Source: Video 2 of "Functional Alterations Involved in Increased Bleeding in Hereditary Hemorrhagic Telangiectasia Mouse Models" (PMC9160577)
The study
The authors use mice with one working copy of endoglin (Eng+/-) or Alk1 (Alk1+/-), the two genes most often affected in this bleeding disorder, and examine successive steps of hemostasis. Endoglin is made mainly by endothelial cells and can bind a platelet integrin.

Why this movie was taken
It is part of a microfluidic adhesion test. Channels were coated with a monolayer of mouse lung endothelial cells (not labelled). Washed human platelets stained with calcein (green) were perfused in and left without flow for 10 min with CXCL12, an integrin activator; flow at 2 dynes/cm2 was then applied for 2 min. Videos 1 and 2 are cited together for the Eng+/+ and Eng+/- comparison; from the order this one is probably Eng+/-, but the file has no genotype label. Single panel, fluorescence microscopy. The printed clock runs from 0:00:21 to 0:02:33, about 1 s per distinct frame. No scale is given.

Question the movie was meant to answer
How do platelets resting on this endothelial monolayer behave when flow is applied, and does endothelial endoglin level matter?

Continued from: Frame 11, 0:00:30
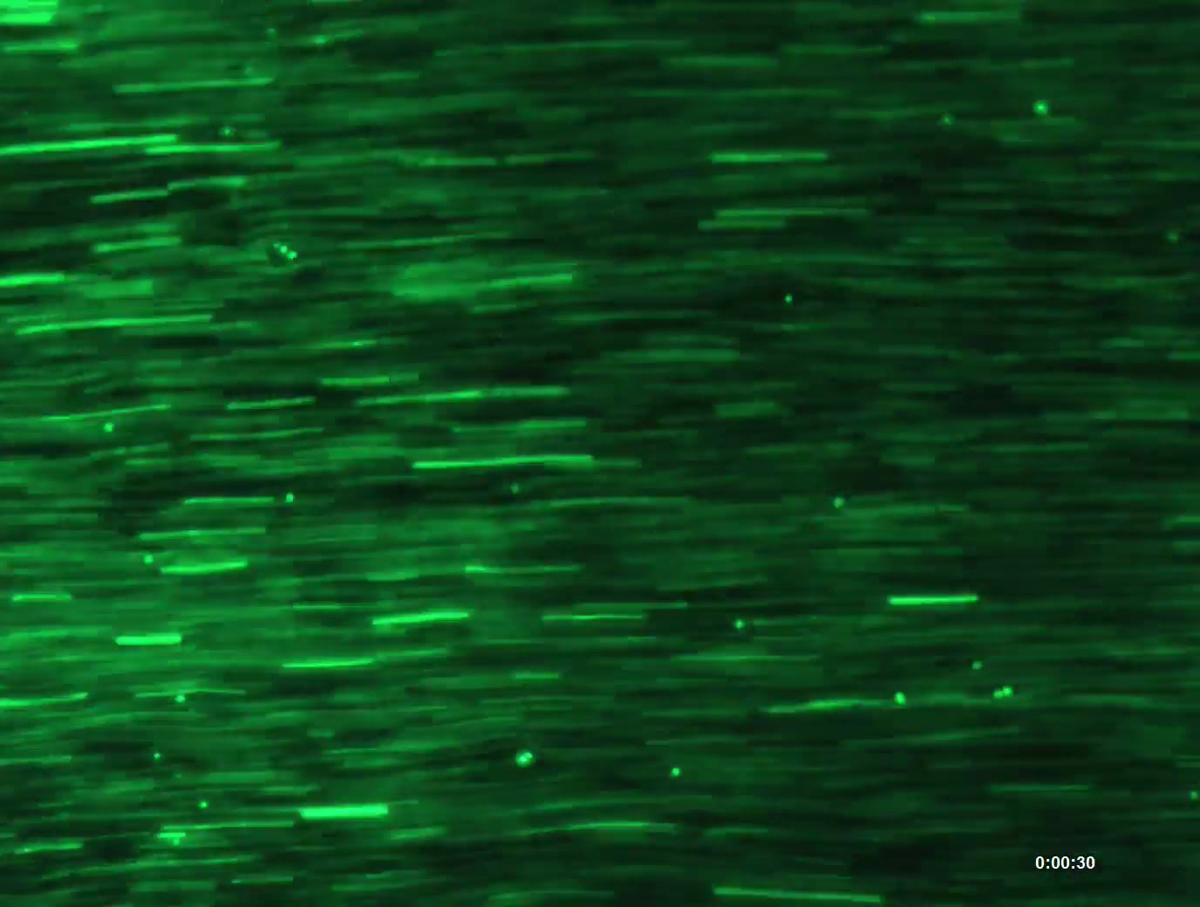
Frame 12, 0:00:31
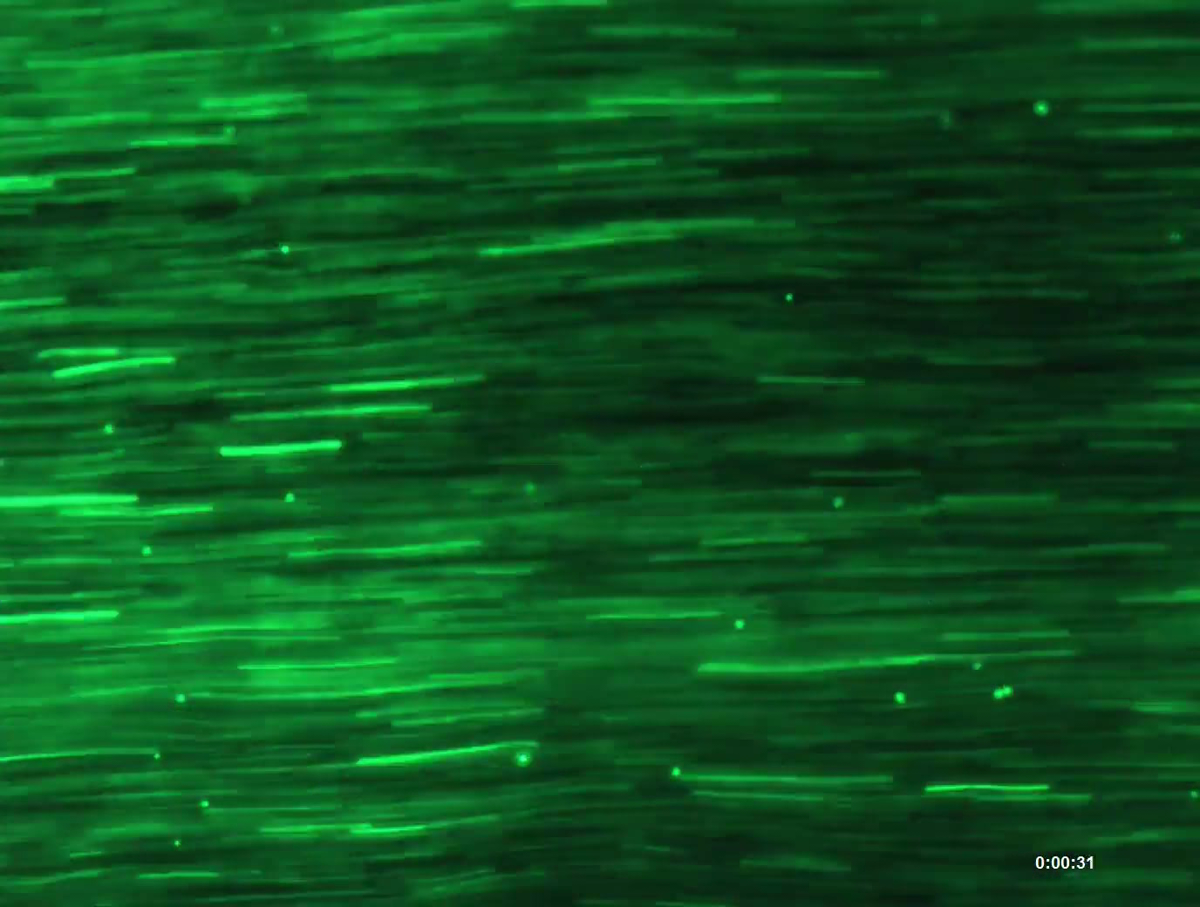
The endothelium's held set survives another second of shear almost intact while the load on it grows: nearly every isolated spot keeps its site, and so does the close pair. The shortest bright streaks, left by the slowest platelets, are clearly longer than a second ago. Many more platelets are also arriving. The field's total calcein signal rises by about a quarter without the residents brightening, so a wave of cells, probably lifted from the channel upstream, has begun to pass.

Two spots have moved while their neighbours stayed fixed. One is displaced along the flow by about its own width, consistent with a platelet slipping on short-lived bonds. The other has shifted mostly across the flow, which drag alone would not produce; it may have pivoted about an off-centre anchor, or another platelet has replaced it.

The loose line of three is down to one clear member, so the two recent additions did not hold. One small compact spot stands where none was a second ago, either a new arrest or a stuck fragment.

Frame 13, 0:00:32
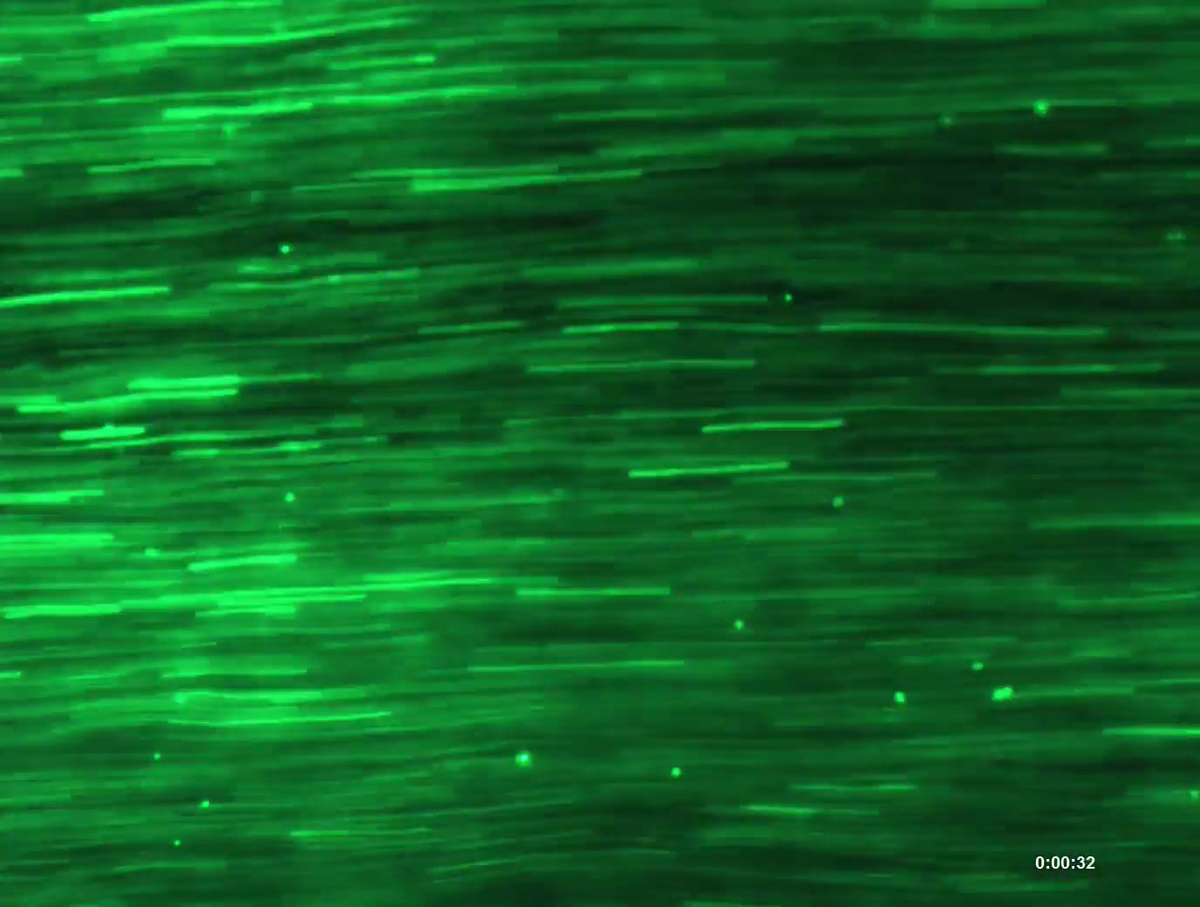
The endothelium's hold is now tested by a surge of passing platelets. Total calcein signal climbs by about another fifth, to roughly 60% above its level at 0:00:29, while the residents themselves do not brighten, so more cells are in the stream. They probably come from upstream, where the resting layer was swept up as it was here. About fifteen to twenty compact spots stay at their sites, and the close pair is still together. Streaks are about as long as a second ago, so the flow may have paused in its rise, and platelet number, more than speed, is what has changed.

The shortest streak runs across a resident platelet, which still shows as a small bump on it. The passing platelet extends to both sides of the resident, so no capture is shown, although a glancing contact may have slowed it.

The resident that slipped along the flow a second ago can no longer be seen, which makes detachment likely, although the crowded stream could hide it. Another looks dimmer and slightly displaced. With supply this rich, the lack of a clear new arrest here argues for a poorly adhesive surface.

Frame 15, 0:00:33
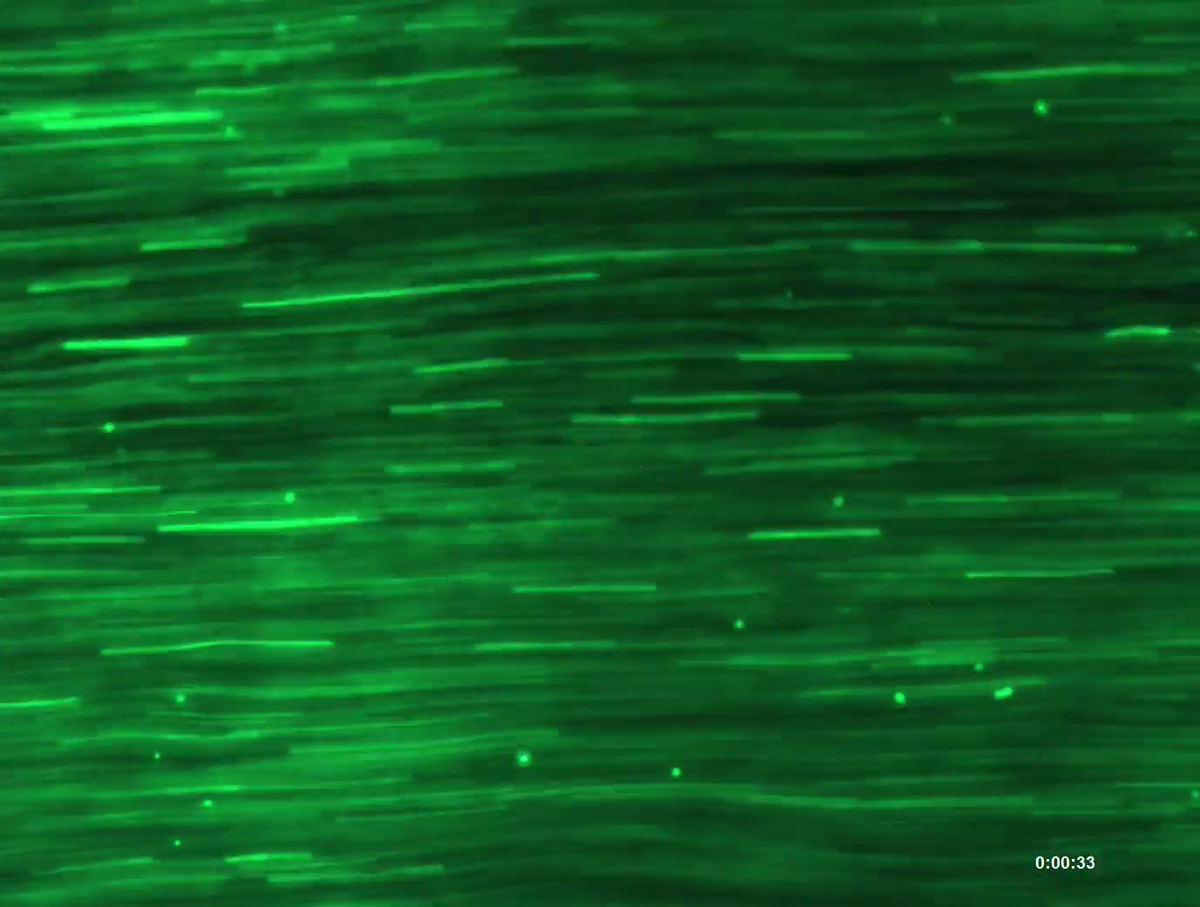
The endothelium keeps most of its resident platelets, but a few contacts fail while the surge of passing platelets is near its peak. About seventeen compact spots hold their sites, including the close pair. The resident crossed by the short streak at 0:00:32 stands alone and sharp in the same place, so its anchorage survived the encounter and the passing platelet was not captured.

Two other compact spots have vanished. One had already been displaced at 0:00:31, which suggests that its contact was failing before it left; the other was the last member of the loose line of three. A third has faded to a faint dot almost at its old site while other residents stay bright, which argues against general bleaching. A platelet may have left a small fragment behind, or be lifting away. That these losses come together with the surge hints that collisions with passing platelets helped to dislodge them, but the load from the rising flow is an equally good explanation.

The total passing signal has begun to fall slightly, so the wave of platelets is probably at or just past its crest.

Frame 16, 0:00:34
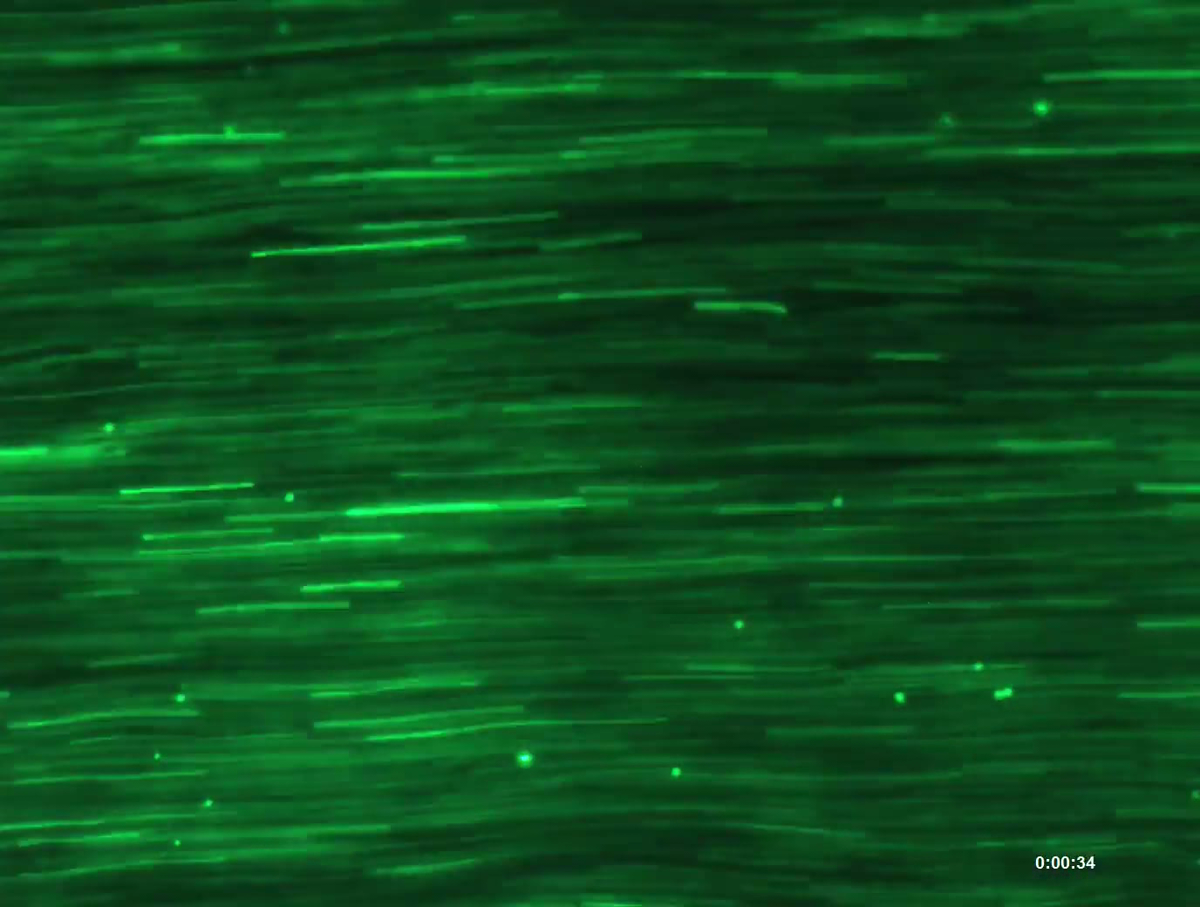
The endothelium holds essentially all of its clearly visible residents through this second, including the close pair, so the losses at 0:00:33 have not spread into a wider failure of adhesion. The surviving contacts look durable at this shear, as expected if several integrin bonds share the load, although stuck fragments would also stay put.

One resident is crossed by a passing platelet whose streak extends to both sides of it. The resident is still in place and the passer was not captured. Two of the faintest dots can no longer be made out, but passing platelets may mask at least one, so detachment is not secure.

The hazy background and bright streaks have thinned further on the formerly crowded side while residents there keep their brightness. That favours fewer platelets in the passing stream over bleaching or dimmer illumination. Short streaks persist, one bending at its end, so some platelets still move slowly near the endothelium, without a lasting new arrest.

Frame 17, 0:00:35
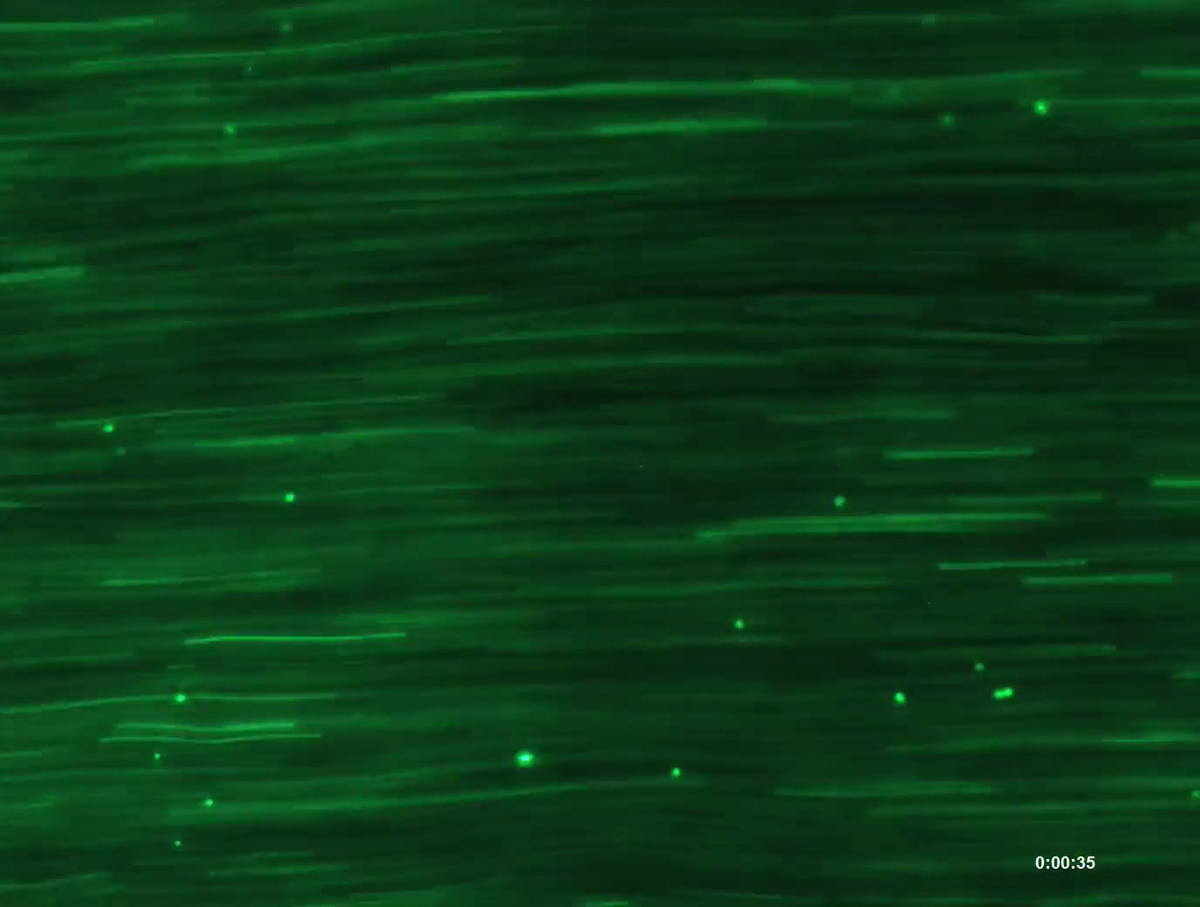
The endothelium is being cleared of loose platelets while its resident set stays put. Bright streaks and haze drop across most of the field within this second, yet the residents, including the close pair, keep their places and most of their brightness. This argues for fewer platelets in the stream rather than calcein bleaching, and the platelets left by the 10 min rest are probably being washed out without much replacement.

The slowest passers thin out most: the shortest bright streaks are now clearly longer than a second ago. The near-wall platelets may have left, or flow may have risen slightly.

The resident crossed at 0:00:34 is alone again, and another is now crossed by a streak extending to both sides, so neither encounter shows capture. A faint dot is visible where a bright streak ended a second ago, supporting masking as a reason dim residents seem to come and go. Two neighbouring streaks bend at the same place, perhaps as flow follows relief in the unseen endothelium.

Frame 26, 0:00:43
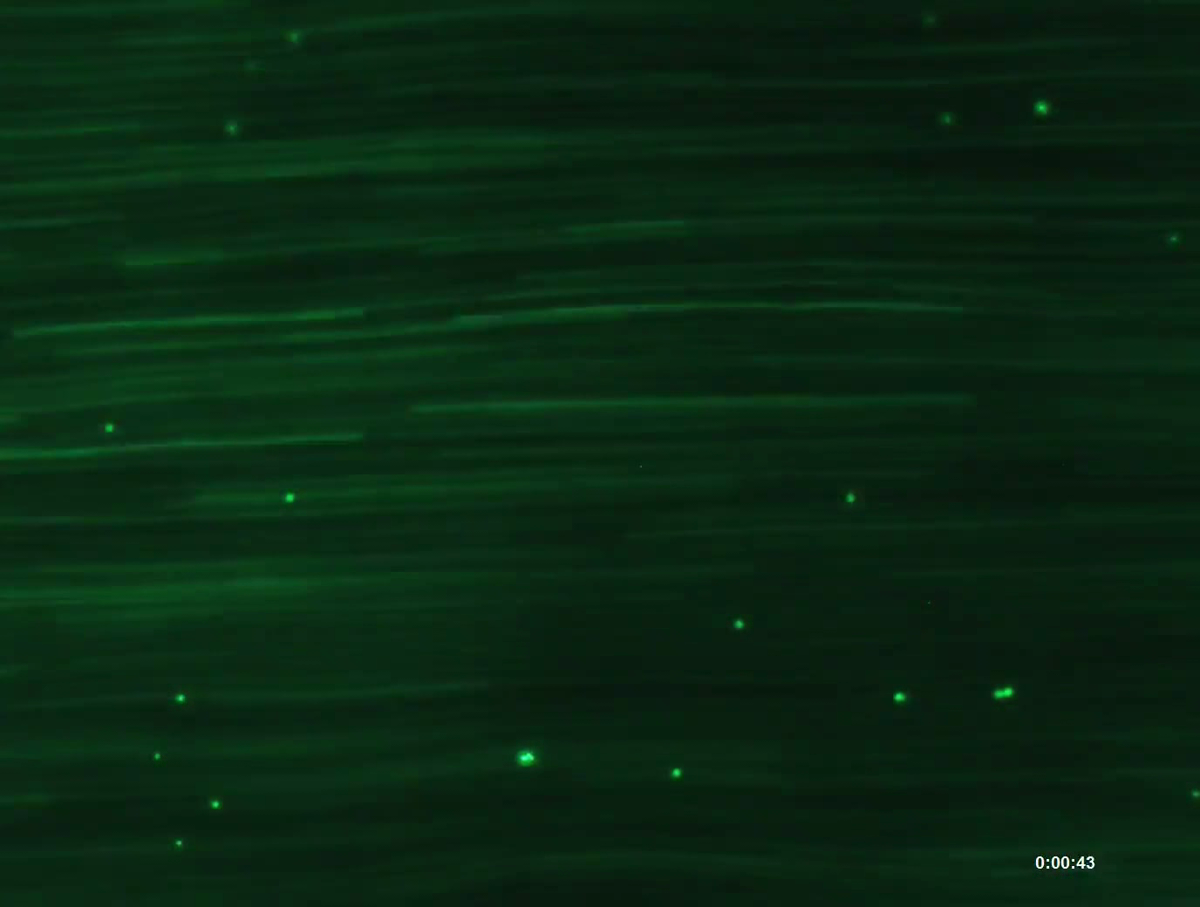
The endothelium sheds its loose platelets over these eight seconds but keeps nearly all the residents. The haze and bright streaks thin overall while most residents stay nearly as bright as before, so the tail of the platelet surge leaving explains this better than calcein bleaching. The bright streaks that remain are fewer, suggesting that the slow platelets nearest the endothelium have largely gone. No passing platelet is clearly captured. One faint spot that stands out now was probably there already, hidden in the haze.

Residents differ in how they bear the load. Most, including the close pair, stay fixed, but three creep gradually downstream, by up to about one and a half platelet widths, one of them obliquely. Their neighbours do not shift, so this probably reflects bonds breaking and re-forming, or membrane tethers lengthening. Two others, a small platelet near the pair and a faint dot beside a fixed resident, disappear abruptly between 0:00:39 and 0:00:40 and do not return, so detachment is likely. Retention is thus sparse but durable, with no genotype comparison possible here.

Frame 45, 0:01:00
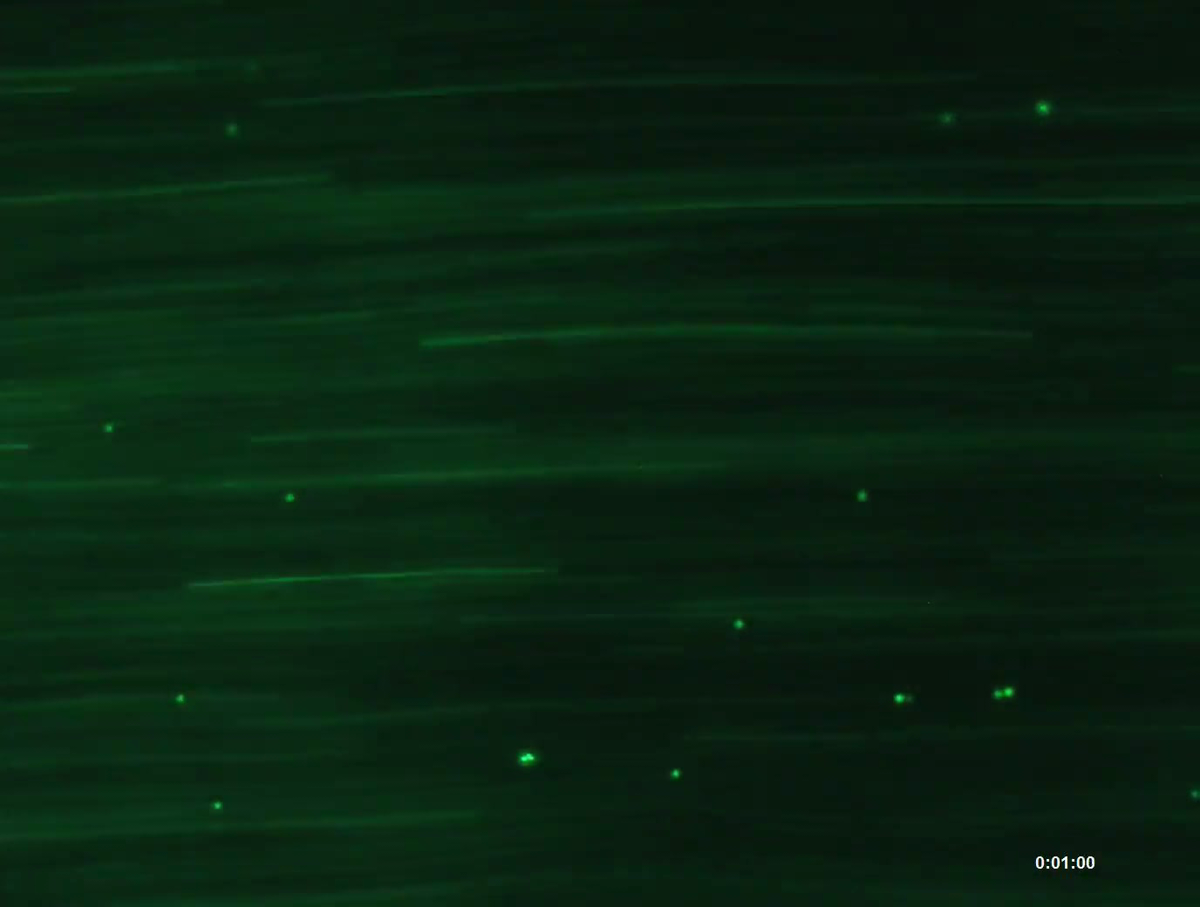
The endothelium loses about a quarter of its residents over these 17 seconds, one or two at a time, while the rest hold. The small platelet or fragment that had appeared at 0:00:31 vanishes abruptly by 0:00:45. Four others, two of them faint, are lost between 0:00:46 and 0:00:54, and each is displaced before it disappears; one slides more than two widths downstream within a second. A slip before departure fits a few bonds failing in turn, the last ones holding briefly. One of them lies at the edge of view and may simply have slid out.

One earlier creeper advances about its own width by 0:00:46, then nearly stops, so it slipped and re-anchored. Another resident, elongated from the start of this interval, gradually shows a dim neighbour downstream. That is likelier a partner sliding off it than a platelet captured from the stream.

The stream thins until 0:00:51, then haze and streaks return by 0:00:54 without residents brightening, so platelets still arrive from upstream. Yet the endothelium gains no clear isolated resident. Most residents are dimmer, so bleaching or dye loss has begun.

